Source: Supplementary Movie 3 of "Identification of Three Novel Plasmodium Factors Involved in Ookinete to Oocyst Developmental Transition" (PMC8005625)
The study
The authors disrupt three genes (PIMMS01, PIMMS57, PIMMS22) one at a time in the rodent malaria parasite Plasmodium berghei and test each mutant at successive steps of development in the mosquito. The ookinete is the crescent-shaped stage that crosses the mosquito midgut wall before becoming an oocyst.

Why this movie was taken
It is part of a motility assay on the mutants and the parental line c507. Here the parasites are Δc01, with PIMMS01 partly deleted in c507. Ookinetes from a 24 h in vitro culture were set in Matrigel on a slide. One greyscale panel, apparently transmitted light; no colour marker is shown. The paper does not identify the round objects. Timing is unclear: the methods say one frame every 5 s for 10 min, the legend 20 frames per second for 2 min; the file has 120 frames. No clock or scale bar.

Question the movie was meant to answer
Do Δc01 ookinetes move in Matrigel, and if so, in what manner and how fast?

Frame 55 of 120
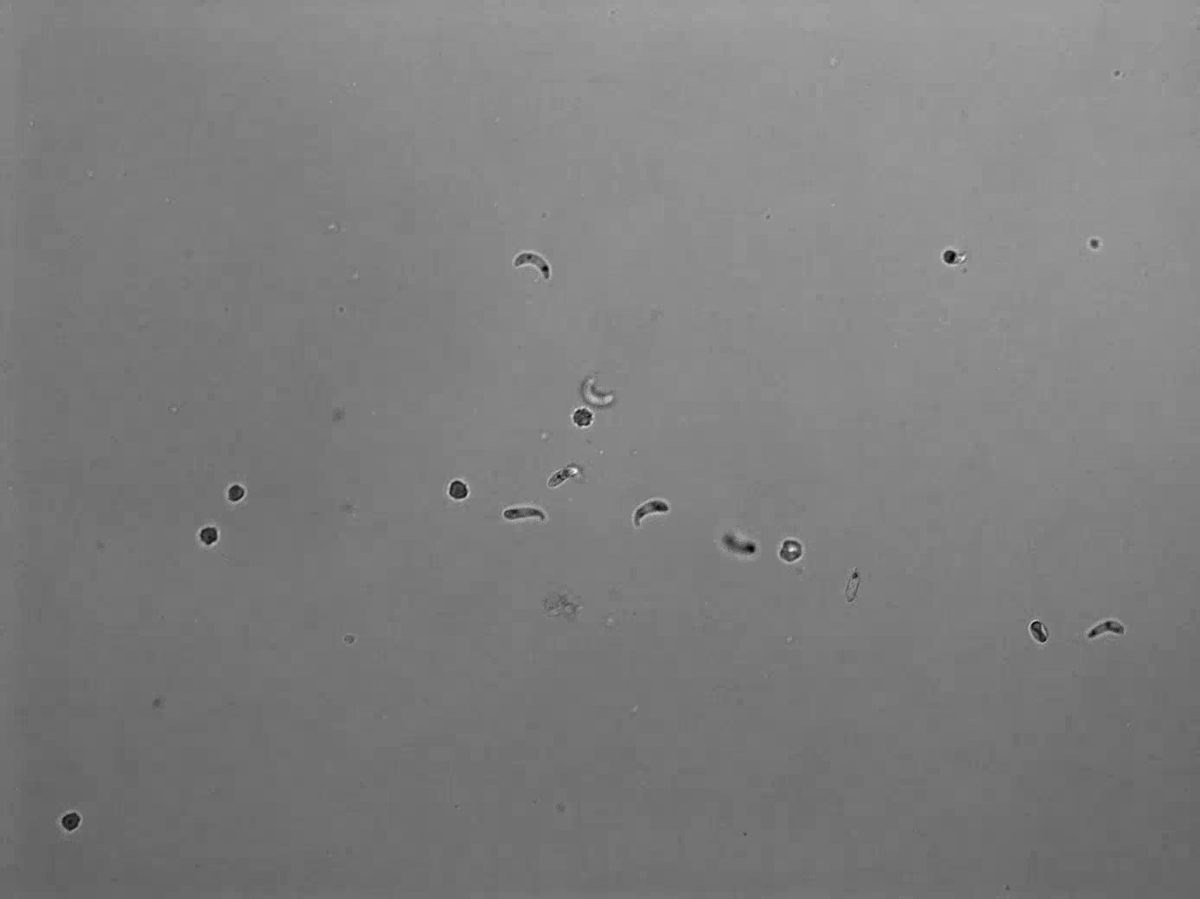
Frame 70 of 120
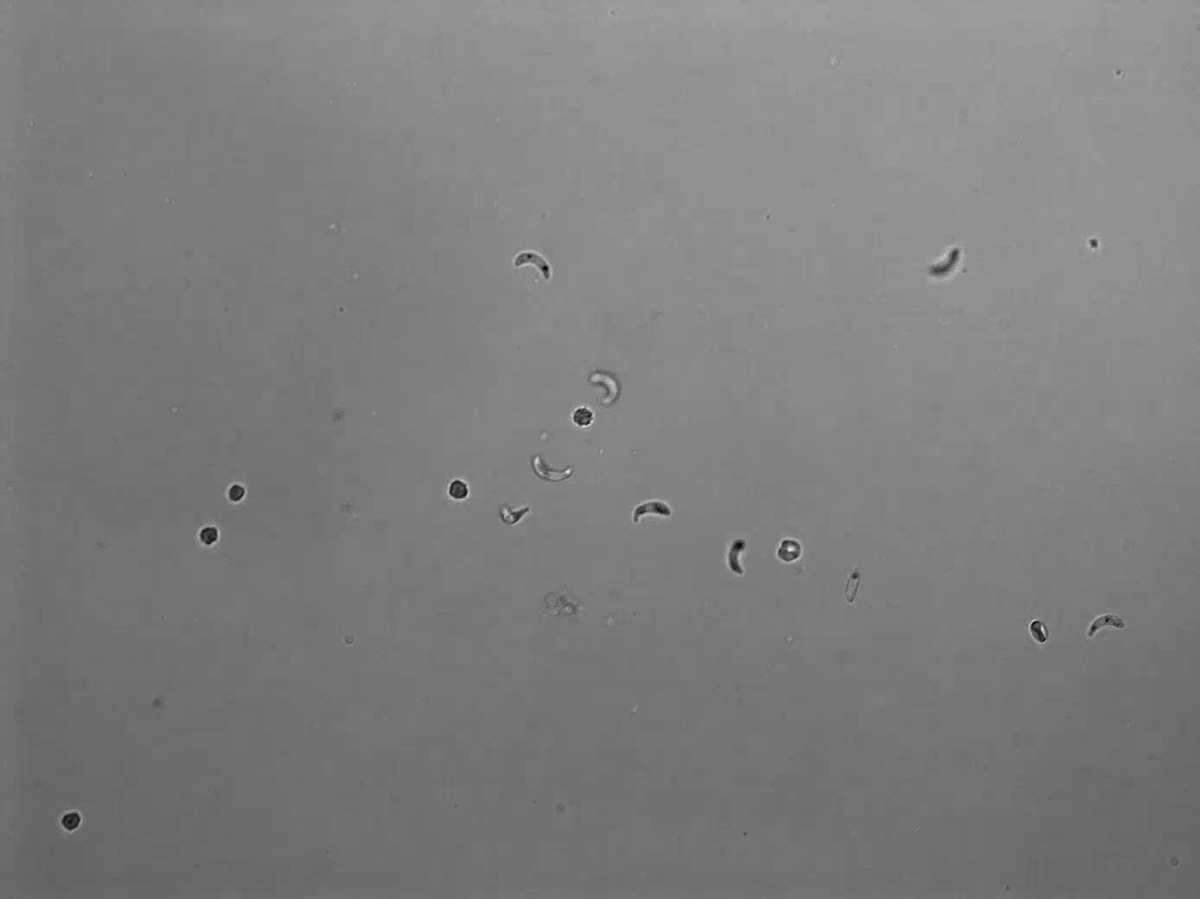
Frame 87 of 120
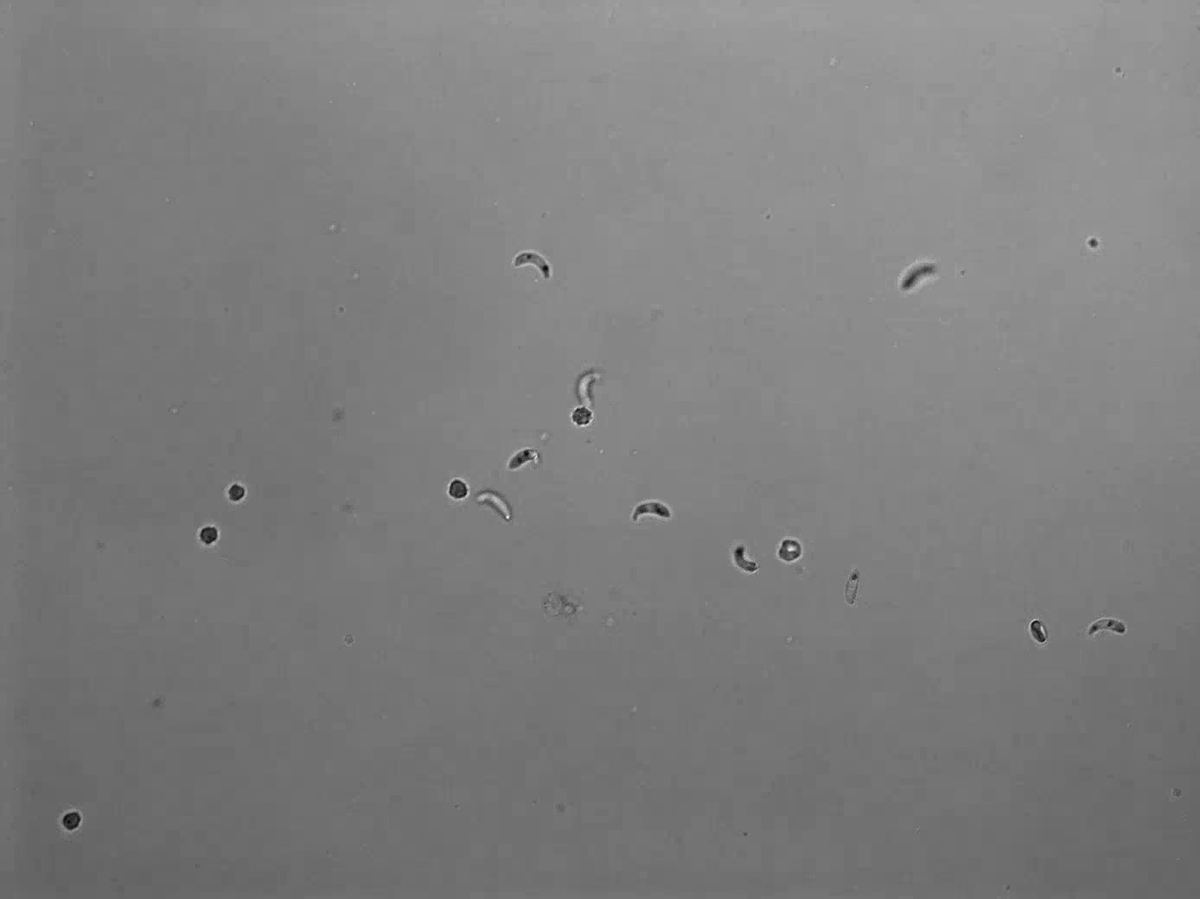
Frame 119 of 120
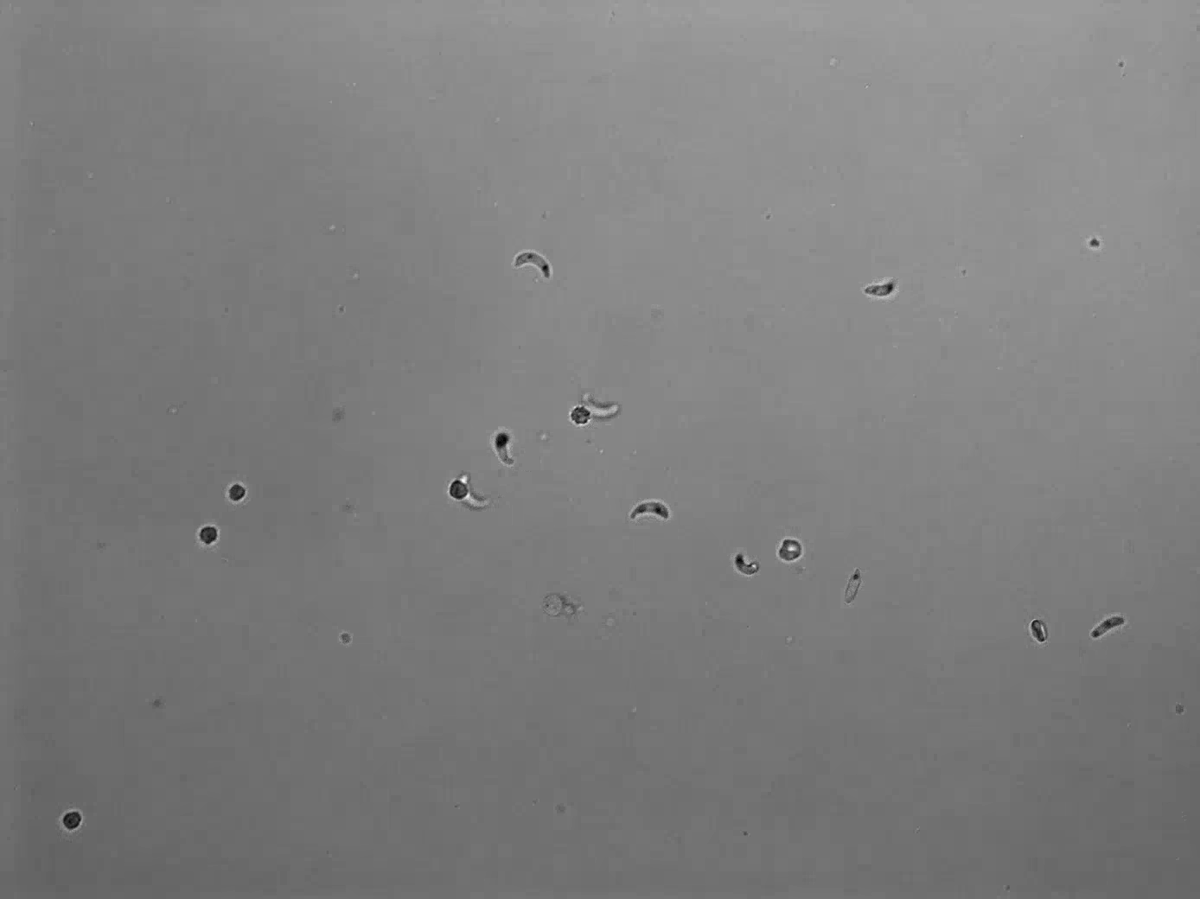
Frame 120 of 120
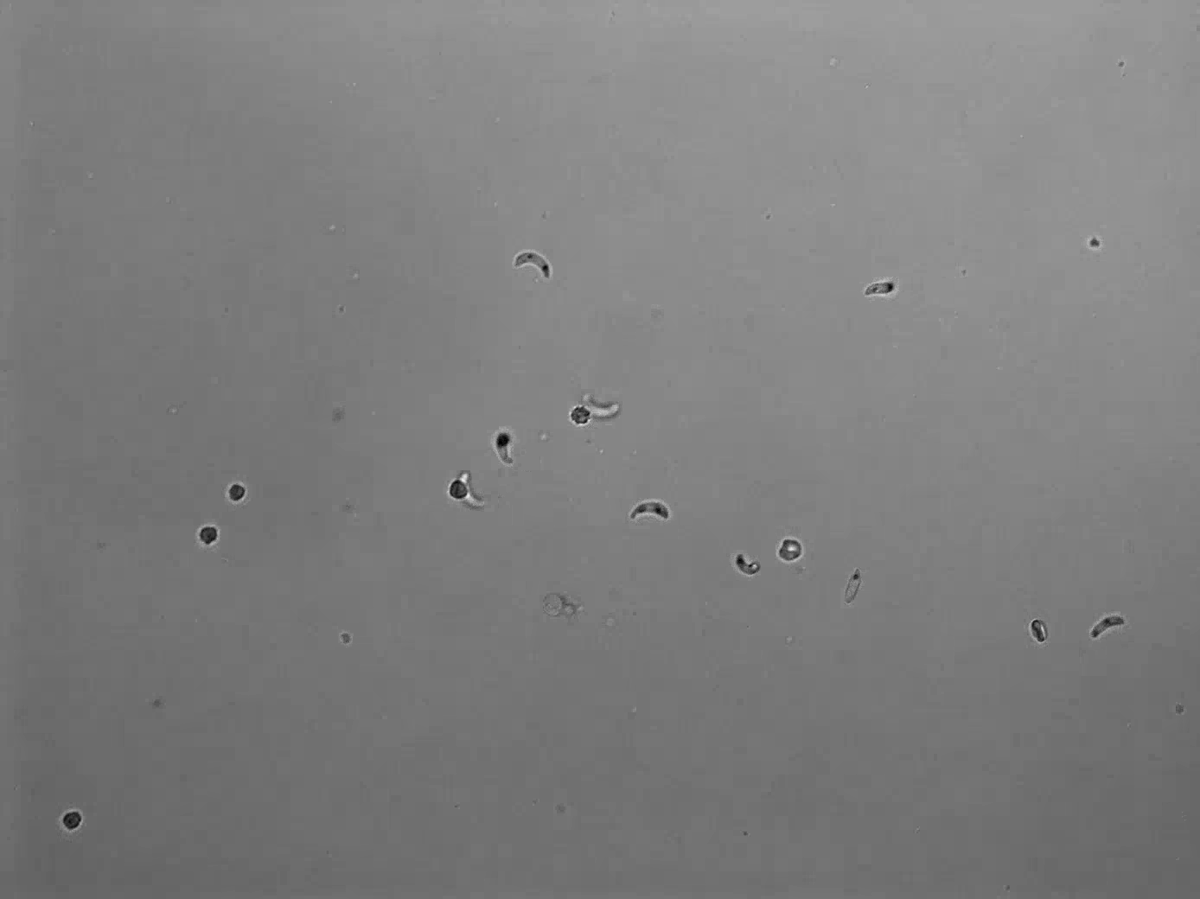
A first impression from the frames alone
A circler uncurls, stalls, then feeds through a sharp fixed bend. Seen: after passing the crenated body repeatedly with its arc intact, the cell opens into a straighter shape at frames 82 to 96 with its lower end at the body. It then emerges to the right with a sharp kink (103 to 113). The kink stays beside the body while the rear arm shortens and the front arm lengthens. The front arm grows more slowly than the earlier orbit would predict. Inference: the cell both straightens and bends beyond its resting curvature, so it is not a rigid crescent under load. A bend fixed in space while the body moves through it suggests passage around a post or through a narrow gap, with adhesion supplying force on both sides. Why it was caught on this pass and not earlier is unexplained; binding to the body or a changed depth are possible.

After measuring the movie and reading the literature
Malaria ookinete slows and bends around a cell
One malaria ookinete that had been gliding in tight circles slowed about threefold next to a small round body and passed through a bend that stayed beside it; by eye, 4 of 9 ookinetes examined near such bodies bent there, including one from the parental line.

Three things needed for the mechanism could not be tested here: depth, width at the bend, and adhesion. The bend was measured in one cell only.

Ookinetes glide by pulling adhesins rearwards. In gel, this one circled beside a small crenated body, probably a red cell. For about 75 frames its arc stayed intact: midlines fit a circle of radius 12.5 px and the front moved 2.7-2.9 px per frame. At frames 76-79 it left that circle, slightly before visible contact.

What followed is as the first reader described, with corrections. The cell did not stall; it slowed about threefold, to 0.7-1.0 px per frame, and stayed slow to the end. Two other gliders did not slow at that moment, although both changed speed as much at other times. The cell looked straighter at frames 82-92, but 54 degrees between its arms overlaps the orbit spread. From frame 91 a bend appeared at the front and passed to the rear by about frame 111, remaining at nearly the same place in the image, with two frames off the trend. The arms met at about 90 degrees against 68 in the orbit. Peak curvature is not exceptional, and weak streaks of the same kind occur in the orbit, as a tilted circle would produce. The evidence is the fixed, travelling bend, not its sharpness.

The body moved about 2 px away from the emerging front, more than three other bodies, and about 11 px left in the first 15 frames as the cell glided rightward past it. Part is earlier creep. This supports contact or coupling through the gel; adhesion is inferred.

By eye, bending beside a body occurred in 4 of 9 cells in selected crops: both in this movie, one of three in Movie 2, where a red cell is dented, one of two in parental Movie 1, and neither in Movie 7. So contact does not always give a bend, and a bend does not require loss of PIMMS01.

The best reading for this cell is a flexible ookinete deflected by an obstacle and following its own front past it. A rigid crescent tilting is disfavoured but not excluded. A narrow gap and two-sided adhesion are untested. Earlier passes ran farther from the body, about 20 px against 10-14, which may explain why only this pass was caught.

The paper reports only speeds and helical tracks. Sporozoites are known to be deflected from circles by pillars. I found no description for ookinetes, but the nearest ookinete papers were not read in full.

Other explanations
1. Rigid crescent tilting in depth (about 15%). For: strong focus contrast, faint trailing end in orbit, weak image-fixed curvature streaks in orbit, ordinary peak curvature. Against: arms meet at about 90 deg beside the body, the body is displaced, and another cell bends while denting a red cell.
2. The cell changes path, depth or speed for its own reasons and the body is incidental (about 11%). For: it leaves the circle at frame 76, slightly early; other gliders vary in speed; slowing persists. Against: the body moves as the cell emerges; the second cell in the movie turns at a body too.
3. Specific binding to the body (about 3%). For: three earlier passes did not catch it. Against: the cell keeps advancing, and the earlier passes were farther off (about 20 px from midline to body centre, against 10-14 px from frame 79).
4. Second object, halo or compression artefact (about 1%). Against: two arms continuous in every frame viewed, length about 30-34 px apart from one false frame, no splice.

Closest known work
Nearest paper opened: PMC3116815 (searched words), Plasmodium sporozoites in pillar arrays are easily deviated from circular motion by obstacles. Same: a circling parasite deflected by a round obstacle. Left as new: the ookinete stage, and a bend fixed beside the obstacle, measured in 1 cell; the passages read do not describe such a bend.
PMC4286792 (opened at searched words, a check, only a reference-list passage returned; abstract start): ookinete gliding in 3D and cell shape. Obstacle bending neither found nor ruled out.
Not opened, abstract starts only: PMC8033522, ookinetes adapt path but not speed to gel elasticity; PMC6760768, non-motile OMD mutants still stretch; PMC3402405 and PMC3912903, pellicle network, shape and mechanical strength.

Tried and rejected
Peak curvature as proof of over-bending: rejected, single orbit frames reach similar values. Straightening as a significant change: not secured, 54+-9 overlaps 68+-17 deg. Drift as the cause of the body's shift: disfavoured, control bodies move at most 0.85 px in x. Global slowing at frame 80: not supported by two other gliders, though both are variable. A check as a clear repeat: withdrawn, the cell is obscured by the bodies. Lower-threshold masks lost the tail in orbit, so the first masks were kept before frame 79; lengths before and after are therefore not strictly comparable. Crops in checks were misplaced and not used.

